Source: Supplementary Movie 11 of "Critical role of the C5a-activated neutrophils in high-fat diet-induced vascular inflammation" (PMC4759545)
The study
The authors feed mice a high-fat diet or normal chow and use intravital fluorescence microscopy of the femoral artery in living, anaesthetised, ventilated mice to examine leukocyte interactions with the vessel wall, and test which cell types and signals are involved.

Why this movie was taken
It is the treated half of a monocyte-depletion test; a separate movie shows a PBS-injected control. The mouse is LysM-eGFP (neutrophils express GFP strongly, monocytes at roughly one tenth of that level), fed a high-fat diet for 4 weeks and given clodronate liposomes, used to deplete monocytes, 24 h before imaging. The general protocol also injects Rhodamine 6G before imaging; whether this greyscale single-panel movie shows GFP, Rhodamine 6G or both is not stated. View: left femoral artery at the level of the epigastric branch, 20x water-immersion objective. Recordings were 1 min at 5 frames per second, but this file has 60 frames, so its frame interval is uncertain. No clock or scale bar is shown.

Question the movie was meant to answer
How do fluorescent leukocytes behave in the femoral artery of a high-fat-diet-fed mouse after clodronate liposome treatment, and does this differ from the control?

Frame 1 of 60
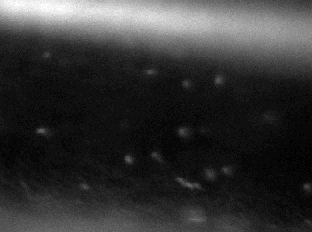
The femoral artery carries fast, pulsatile blood, and its high wall shear normally leaves leukocytes little chance to hold on. In other inflamed vessels, activated endothelium displays selectins that let leukocytes roll, and chemokines then activate integrins that arrest them on ICAM-1 and VCAM-1. Four weeks of high-fat diet may push this artery toward that state. Clodronate liposomes test which cells take part: phagocytic monocytes and macrophages engulf them and die from the released drug. Neutrophils are usually expected to survive, although in other work clodronate liposomes stunned their function (PMC10256951). If monocytes make up or support the interactions, fewer cells should engage the wall than in the PBS control.

At this moment the artery, probably the dark band between brighter flanking tissue, still has about fifteen separate fluorescent cells over it, so depletion has not emptied the field. Most are compact and rounded rather than drawn into long streaks, which suggests they are slow or stationary; free-flowing arterial cells would probably blur. A few are elongated, and one thin, kinked body near the lower border could be a spread or perivascular cell. Under GFP, the brighter cells would most likely be neutrophils, but Rhodamine 6G would label leukocytes generally. One frame cannot separate rolling, adherent and adventitial cells.

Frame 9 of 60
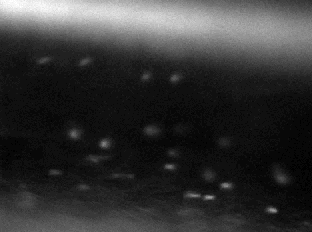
Leukocytes are rolling along the arterial wall, so clodronate treatment has not abolished this interaction. Most tracked cells move in one shared direction, presumably downstream. The two cells near the upper margin travel almost in step, by several cell diameters, while the central cell advances more slowly. A compact cell toward the lower margin appears to slip suddenly into a streak, then slow again. Steady and jerky motion would fit selectin bonds forming ahead and breaking behind, with slips when too few hold.

Two cells near the lower margin stay in place, probably firmly arrested or outside the lumen; a moving neighbour passes one of them. New cells keep arriving, so more are visible now, but this may simply be fluctuating supply. The kinked body, which I suggested was spread or perivascular, breaks into separate bodies that move on, so it was probably several closely spaced rolling cells. They may be spared neutrophils, but the label and the depletion are unverified here.

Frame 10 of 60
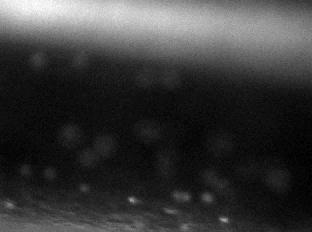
The artery wall itself has moved relative to the focal plane, and the leukocytes have moved with it. A single shift of the tissue, or refocusing by the operator, is the likelier cause: the preceding nine frames stay steady, whereas a heartbeat or ventilator breath would probably have shown up there repeatedly. Cells over the middle and the upper margin fade and swell into soft discs together, while cells and fine fibrous wall texture along the lower margin become sharper. This shared dimming is defocus, not detachment: most cells can still be matched to nearby faint discs, and the upper pair keeps almost the same spacing.

That persistence argues that these cells remain associated with the wall, since free cells in fast arterial blood would be unlikely to keep their arrangement. Many also shift slightly the same way, but rolling cannot be separated here from tissue displacement. The sharp cells at the lower margin may have been there already, out of focus, so my earlier reading of rising numbers as new arrivals is less secure. Nothing here shows a change in adhesion or a clodronate effect.

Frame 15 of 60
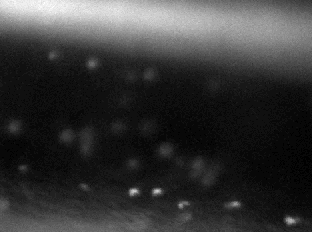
Leukocytes keep rolling in one shared direction along the arterial wall, at different speeds, which fits each cell forming and breaking its own set of adhesive bonds. Two neighbours near the lower wall advance roughly one to two and a half cell diameters per frame, and the gap between them varies, so they are not simply carried by wall motion. A mid-vessel cell moves a similar distance, while a group farther upstream barely advances. Beside the lower wall, one small cell stays at the same spot throughout, consistent with firm arrest or a position outside the lumen.

The tissue has also returned toward focus: soft discs sharpen into compact cells, strengthening the earlier view that their dimming was not detachment. Two broad bodies resolve into closely spaced cells. Leukocytes captured by already adherent ones can form such groups in other vessels, but chance crowding is equally possible here. Interactions therefore persist after clodronate, possibly by spared neutrophils; whether they are reduced needs the control.

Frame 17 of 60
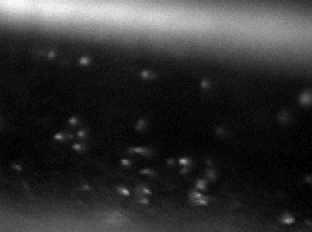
Leukocytes keep rolling downstream, and cells within a group now separate, as expected if each holds the endothelium through its own set of transient bonds. One broad body resolves into three cells: its top member gains almost a cell diameter, the lowest moves less, and the middle one hardly moves. Shared wall motion cannot explain that difference. The mid-vessel cell advances modestly, then roughly twice as far, and ends as a streak. Probably too few bonds held it and it slipped during the exposure, although tissue motion or a second overlapping cell could add to the stretch.

The farther upstream group that had barely advanced now gains about a cell diameter, so those cells are slow rollers rather than arrested. The cell beside the lower wall still stays put while its neighbours pass.

More cells appear upstream and mid-vessel, but mid-vessel cells sharpen as the lower-wall texture blurs, so refocusing may reveal some rather than new capture adding them. Rolling clearly persists after clodronate, whichever leukocytes these are.

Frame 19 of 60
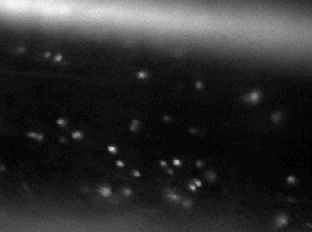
Leukocytes keep rolling in fits and starts, with neighbours under the same flow moving at different speeds. The stretched mid-vessel cell goes on downstream but takes a shorter step the second time, ending as one compact cell. That favours a single cell that slipped, then slowed, probably as new bonds formed, over the two-cell alternative. The two cells just below it creep only a fraction as far. Near the upper margin, one cell closes most of the gap to a nearly stationary one ahead. At the upstream edge, a bright cell appears to jump several diameters and then almost stop, although two different cells could give this impression.

Close contacts also loosen or shift: a crowded body by the lower wall draws out into two, while the rounded cell next to it resolves into a touching pair, partly through refocusing. The fixed cell nearby stays in place, only dimmer as the lower wall defocuses. Weak, intermittent tethering therefore still holds cells after clodronate, but firm arrest remains uncommon here.

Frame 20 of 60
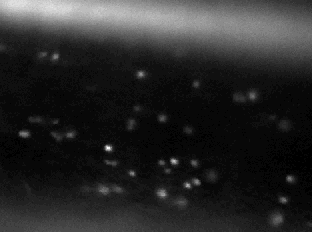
Leukocytes keep rolling downstream while individual cells slip, pause and separate, so adhesion is being set cell by cell. The middle member of a loose mid-vessel trio stretches into a dim streak and advances well over a cell diameter, while the bright cell above it and the compact cell below move much less. It probably ran short of load-bearing bonds during the exposure, although a second overlapping cell is possible.

Two touching cells near the lower wall pull apart as one advances and the other barely moves. Near the upper margin, another pair also separates, its dimmer leading cell moving off and leaving the brighter one almost in place. Such contacts look transient, with no sign here of stable leukocyte clusters.

By the lower wall, a roller closes on a small fixed cell from upstream. Several other cells hardly move, but one interval cannot tell a pause from firm arrest; only two cells, both beside the lower wall, have held one place since the first frame.

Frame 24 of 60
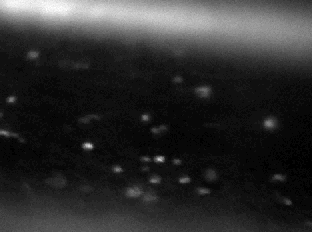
Leukocytes are rolling in two modes: a steady creep with many small steps, and a stop-and-go motion where holding bonds probably give way and reform. The bright mid-vessel cell advances about half a cell diameter per frame, and the loose group upstream of it keeps a similar pace. Near the upper margin, by contrast, an isolated cell that had been nearly stationary stretches into a streak, rounds up farther downstream, then streaks again. The pause makes it likely that this is one cell re-tethering.

Contacts form as well as break. The touching pair by the lower wall separates as its leading member slips ahead, while the upstream pair near the upper margin closes until its cells overlap. That could be contact or simply passing.

The soft, fixed cell by the lower wall keeps its position while a newly visible roller passes, so tissue drift cannot explain the shared downstream travel; this cell is arrested or extravascular. Most of the other apparently paused cells have moved on, supporting rolling over firm arrest after clodronate.

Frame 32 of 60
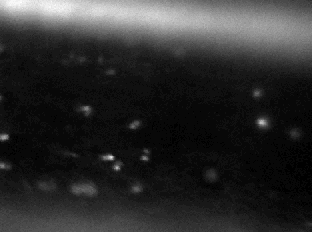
Leukocytes are rolling off downstream faster than new ones join, so fewer engage the wall at this moment. Arrivals and departures are not balanced over so short a window, and this need not reflect progressive depletion.

Adhesion varies between cells and over time. The bright mid-vessel cell speeds up, slows and reaches the downstream edge, so its earlier steady creep did not last. A neighbour nearer the lower wall seems to jump several diameters, then creep, as if its bonds failed and reformed. The loose group behind advances at about half a diameter per frame. One follower closes on a slower member, and the broad pair by the lower wall travels together.

Two compact cells near that group vanish while neighbours stay sharp, probably by detaching or slipping away, though exit from focus is possible. The large upstream cell creeps less than one diameter overall, probably held by stronger or more numerous bonds. The soft fixed cell has not moved. Clodronate has therefore left both transient and sustained interactions intact in some cells.

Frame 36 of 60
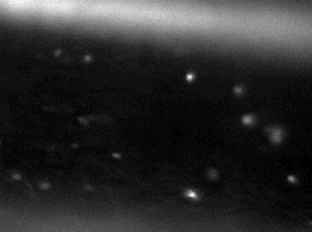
Leukocytes are joining the wall as well as leaving it, so recruitment continues after clodronate. Near the lower wall a cell appears with a long streak trailing upstream, then becomes compact and creeps, as expected if it arrived fast and was braked by its first bonds. Two others show up at almost the same moment, one toward the upper margin and one at the upstream edge, and slow similarly. A brief fall in flow could have favoured all three, but chance arrival is equally possible. Some may have rolled in quickly rather than tethered from free flow.

Downstream, adhesion is failing: two bright neighbours creep side by side until one streaks, and then both disappear from their places, probably slipping or detaching. The touching mid-vessel pair draws apart, and the broad pair by the lower wall no longer travels together.

The large upstream cells each advance by about two diameters, while the soft fixed cell stays put. Visible cells are briefly replenished when the three arrive, but end somewhat fewer than before, so losses still outpace capture here.

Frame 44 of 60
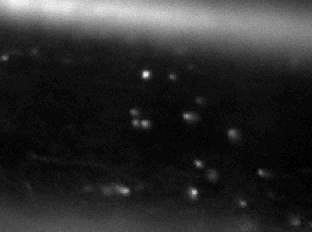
Leukocytes recover in number on the wall after a low near frame 38, supporting fluctuating turnover rather than progressive loss after clodronate. Below the soft fixed cell, a leukocyte appears with a long upstream streak, then creeps as a compact body, as expected if new bonds braked it. Another roller passes the fixed cell, which still has not moved. Mid-vessel, two cells come alongside each other and a third joins them. The trio then advances together, but proximity does not prove that they adhere to one another.

The broad body that entered farthest upstream resolves into three cells that separate. The large bright cell ahead of it stays single and creeps until about frame 41, then gains two to three diameters in each of the last two frames with a trailing streak, so the bonds that had held it have probably failed. The bright cell near the upper margin does the opposite: it rolls at about a diameter per frame, then slows to less than half that after frame 41. A long, faint streak downstream probably marks a leukocyte passing with little braking. Whether clodronate reduced these interactions still depends on the control.

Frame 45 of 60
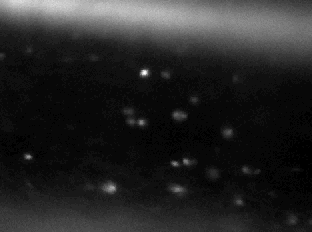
Leukocytes keep rolling downstream, and flow is being resisted by each cell separately. A compact cell now sits at the downstream end of the long, faint streak from the previous frame. I probably misread that streak as a leukocyte passing with little braking; more likely new bonds slowed it sharply, though a second cell arriving there is possible.

Near the lower wall, the bright roller stretches as it gains over a diameter, probably slipping, while another catches the dimmer cell ahead until they overlap. Just above the soft fixed cell, two compact cells lie where one was. One has a faint upstream tail, suggesting a recent arrival, but which is which is unclear.

The bright cell near the upper margin, slow for several frames already, barely moves as its follower gains. The large bright cell farther upstream takes a shorter step of just over a diameter after its two long ones, probably re-tethering. The mid-vessel trio creeps on, its spacing loosening slightly, so its members need not be attached. The fixed cell shows only the small tissue shift. Capture and slipping thus coexist after clodronate.

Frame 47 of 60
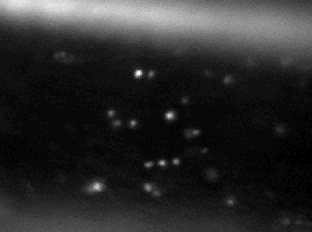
Leukocytes keep rolling, but several crowded groups come apart, as expected if each cell's endothelial bonds break at different times. Just above the soft fixed cell, the leader of a close group slides two to three diameters through a streak, then rounds up again. Three spaced cells now lie there, so the faint tail I took for a recent arrival was more likely a third, overlapping cell. The stretched lower-wall roller likewise resolves into two, weakening my slip reading.

The mid-vessel trio opens further as its trailing member lags, more evidence against stable attachment. The bright upper-margin cell resumes a slow creep while its follower still gains.

Adhesion also seems to fail: the small downstream cell dims and disappears, probably detaching, though leaving focus is possible. Two dim rollers upstream of the fixed cell are gone from their places; one may have jumped ahead unrecognised. The fixed cell stays put. Rolling thus persists after clodronate, while any reduction remains untested.

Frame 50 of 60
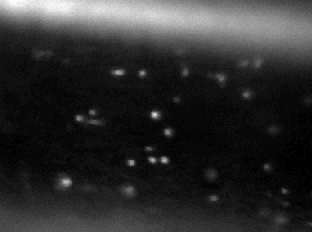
Leukocytes are still being recruited to the wall after clodronate. Upstream, two compact cells appear, one toward the upper margin and one beyond the soft fixed cell, and both then creep downstream. Abrupt capture from fast flow would explain this, although quick rolling into view or entry into focus is possible. More cells also enter near the lower upstream edge.

Cells already rolling change places, which supports separate bond sets over any common carrier. In the loose mid-vessel trio, the middle member overtakes the leader, while the trailing cell streaks almost level with it, so its earlier lag was temporary. A small dim cell slips past two slower neighbours. The bright upper-margin cell speeds up and stretches, leaving its follower behind. By the lower wall, the downstream roller smears, gains several diameters and rounds up again, probably slipping and re-tethering.

The fixed cell stays put. Recruitment is therefore ongoing, but cell identity and any reduction remain unresolved.

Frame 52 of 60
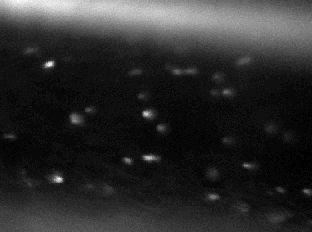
Leukocytes keep switching between fast slips and slow rolling, as expected when a cell briefly loses most of its load-bearing bonds and then forms new ones. The bright upper-margin cell apparently jumps about ten diameters downstream in one frame, then barely advances and sits compact and bright, while its follower takes only short steps; the match rests on brightness and line of travel. The small dim cell between them and the mid-vessel pair also jumps, then slows. Meanwhile the bright mid-vessel pair creeps at a similar pace, so a surge in flow alone cannot explain the jumps.

Catching up is now common too. In the loose downstream trio, the streaking member draws onto another until they form one broad body, and two rollers below the mid-vessel pair close into a single elongated one; overlap does not prove adhesion. The dim cell above those two is gone, and may be the streak that then slows near the downstream edge, though a different cell is possible.

Upstream, more cells appear and creep, while the fixed cell stays put. Rolling and recruitment therefore persist after clodronate.

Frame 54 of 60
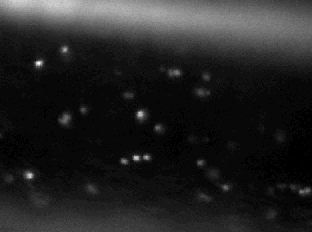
Leukocytes keep rolling after clodronate, and overlapping cells separate again, arguing against stable leukocyte-leukocyte adhesion. Below the mid-vessel pair, the elongated body reopens into two cells that creep with a neighbour as a row of three. The broad downstream body becomes lobed, as if its two cells are sliding past each other. By the lower wall, the bright body splits and its dimmer part ends up well ahead.

One small cell appears to slip past the fixed cell, travel several diameters, then almost stop, probably as new bonds brake it. A compact cell also turns up near the upper margin after a faint streak, perhaps captured from fast motion, though its origin is unclear. More cells gather at the lower upstream edge.

Meanwhile, the follower of the bright upper-margin cell nearly fades out after a short advance, through detachment or loss of focus, while its leader creeps on. The fixed cell stays put. Turnover continues, with no clear overall change in interaction.

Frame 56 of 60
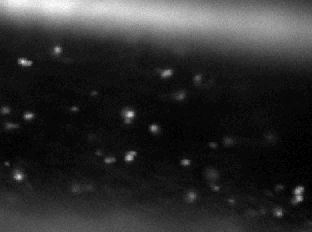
Leukocytes keep rolling downstream, and another crowded group comes apart as its members probably lose their bonds at different moments. The broad lobed body near the downstream edge first shrinks to a small touching pair, with a faint cell ahead. Three separated cells, one streaked, then lie farther downstream, probably after slipping several diameters. The dim neighbour just behind only creeps, so faster flow alone cannot explain this.

Higher up, the dim cell above the bright mid-vessel leukocyte also seems to jump, then slow. That bright leukocyte keeps rolling and shows a small lobe below, perhaps a second cell emerging from overlap. In the row of three, the trailing member draws level with the middle one while the leader moves ahead.

Upstream of the fixed cell, a soft leukocyte appears with a faint upstream trail, suggesting recent braking, and more cells gather at the lower edge. The fixed cell stays put. Bond turnover and recruitment thus both continue after clodronate.

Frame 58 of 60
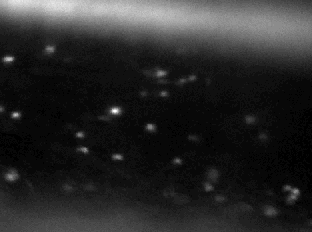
Leukocytes keep rolling, and crowded ones separate again, consistent with each holding the wall through its own bonds. The lobe below the bright mid-vessel cell gives way to a dim streak slightly ahead of it, probably the second cell suspected earlier, now slipping, while the bright cell rolls on more evenly. Upstream of it near the upper margin, two soft bodies each resolve into two cells with widening gaps.

Some cells leave: the two small dim rollers ahead of the bright cell vanish within one frame, by fast rolling out of view or detachment. Just behind them, however, a faint disc seems to sharpen into a compact cell, so its appearance need not mean capture. Farther upstream, a rounded cell turns up mid-vessel, perhaps newly braked.

Softening along the lower wall is probably defocus. A roller there passes just beneath the fixed cell, which still stays put. Turnover therefore continues after clodronate, without a clear trend.

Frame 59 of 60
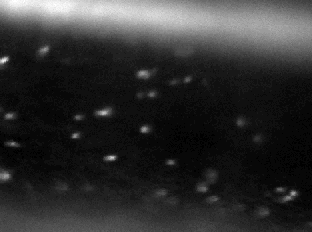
Leukocytes keep rolling downstream, mostly by half to one cell diameter, while a few slip farther, as expected if each cell's bonds fail independently. The dim streak beside the bright mid-vessel cell gives way to a compact cell two to three diameters or more ahead, supporting my reading of a second cell that slipped and was then slowed by new bonds. The bright cell itself advances nearly two diameters, almost twice its previous step, and elongates, so its even pace has faltered. Nearer the upper margin, a bright leukocyte seems to overtake its dim neighbour, and in the pair below, the trailing cell closes on the leader.

Two cells farther into the lumen leave their places. A streak near the downstream edge may be one of them slipping, though the jump is too large to match securely. Upstream, the crowded trio loosens as its leading and lowest members move while the third barely does. The fixed cell shows only a slight shift, probably tissue motion. Rolling thus continues after clodronate, without resolving which leukocytes sustain it.

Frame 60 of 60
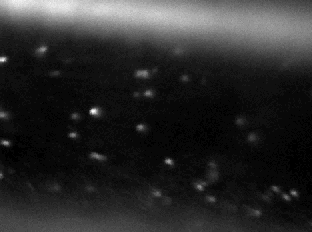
Leukocytes are still rolling downstream in the last frame, some in long steps and others creeping, so this behaviour persists through the recording after clodronate. The bright mid-vessel cell is compact again but still gains about one and a half diameters, nearly as far as in its stretched step, so any braking by new bonds came late or is not yet shown. Below it, another roller gains about two diameters and elongates, while the two cells beside them creep about half a diameter.

In the crowded upstream trio, only the leader clearly advances, so its lowest member's earlier movement was temporary. Near the upper margin, a dim leukocyte leaves its partner and a faint cell appears far downstream. It could be the same cell after a long slip, but the match is insecure.

The soft fixed cell stays put as a small dim body appears beside it, perhaps a roller emerging from overlap. A second, smaller fixed cell farther downstream along the lower wall is also still where it was in the first frame; both are either arrested or extravascular. Thus clodronate did not abolish rolling, but only the PBS control can show a reduction, and the rollers' identity remains unknown.

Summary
Leukocytes roll along the femoral artery wall despite clodronate treatment. In other vessels, selectin bonds form at a cell's front and break at its rear, slowing it against flow; integrins can then arrest it. The bonds themselves are not visible here.

About fifteen cells are distinct in frame 1. Shared downstream rolling is clear by frame 9, typically by about 0.8 cell diameter per frame over the movie, with occasional slips of two to ten. In frames 15–24, neighbours move at different speeds, and some pause, streak and slow again, probably as bonds fail and reform. In frames 10–15 the vessel shifts and defocuses once, then settles at a new position, so the higher numbers afterwards may partly reflect better focus. Visible cells peak near frames 20–22, fall to less than half near frame 38, and recover from about frame 44 to a high level in frames 50–60: turnover fluctuates without progressive loss. Crowded cells repeatedly separate. Two cells beside the lower wall stay fixed throughout. The uncertain interval prevents conversion to seconds: 60 frames would last 12 s at 5 frames per second, or 60 s at one.

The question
Partly answered. After clodronate, fluorescent leukocytes still roll, with intermittent slips, new arrivals and losses; sustained arrest is rare. Frames 9, 15–24, 34–36, 40–52 and 56–60 show this best.

Compared with the PBS movie, rolling is not visibly reduced. By the same count, a typical frame holds about 18 moving cells after clodronate and 15 after PBS, with similar typical steps of roughly 0.8 and one cell diameter per frame. An untreated wild-type mouse on the same diet shows about nine, and a chow-fed one essentially none, so rolling goes with the diet. This agrees with the authors' own description that depletion did not change recruitment. These are single mice with different focus and brightness, so small differences mean little. Depletion was not verified here. The rollers could be spared neutrophils, which would suit a bright GFP signal, but if Rhodamine 6G contributes, other leukocytes are possible. The pair suggests that the clodronate-sensitive cells are not needed for most rolling; it cannot exclude a smaller contribution.

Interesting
1. Steady rollers and stop-and-go cells coexist, and some switch. One bright cell near the upper margin rolls at about a diameter per frame in frames 36–41, less than half that in frames 42–47, then apparently slips about ten diameters at frame 51 before slowing. This could reflect changing bond numbers or patchy endothelial ligands. I am confident of the variation, not its cause. Tracking at a known frame rate would test whether slips recur at particular sites; selectin blockade and flow measurement would separate bonds from shear.

2. Crowded cells overtake and part (frames 19–20, 47–58), suggesting that most are not stably attached to each other. I am moderately sure, since overlap hides contacts. Brief secondary capture remains possible; fast three-dimensional imaging with PSGL-1 or L-selectin blockade could test it.

3. Two cells near the lower wall, one soft and one small, stay put from frame 1 to 60 while rollers pass them. They could be arrested leukocytes or perivascular cells, perhaps macrophages that escaped clodronate. The PBS movie holds more such fixed bodies, at least five clear ones. If these are monocytes or macrophages, clodronate may have removed them while sparing the rollers, but a different depth or field could equally explain it. Depth stacks with a luminal tracer would place them, and macrophage and neutrophil markers would identify them.

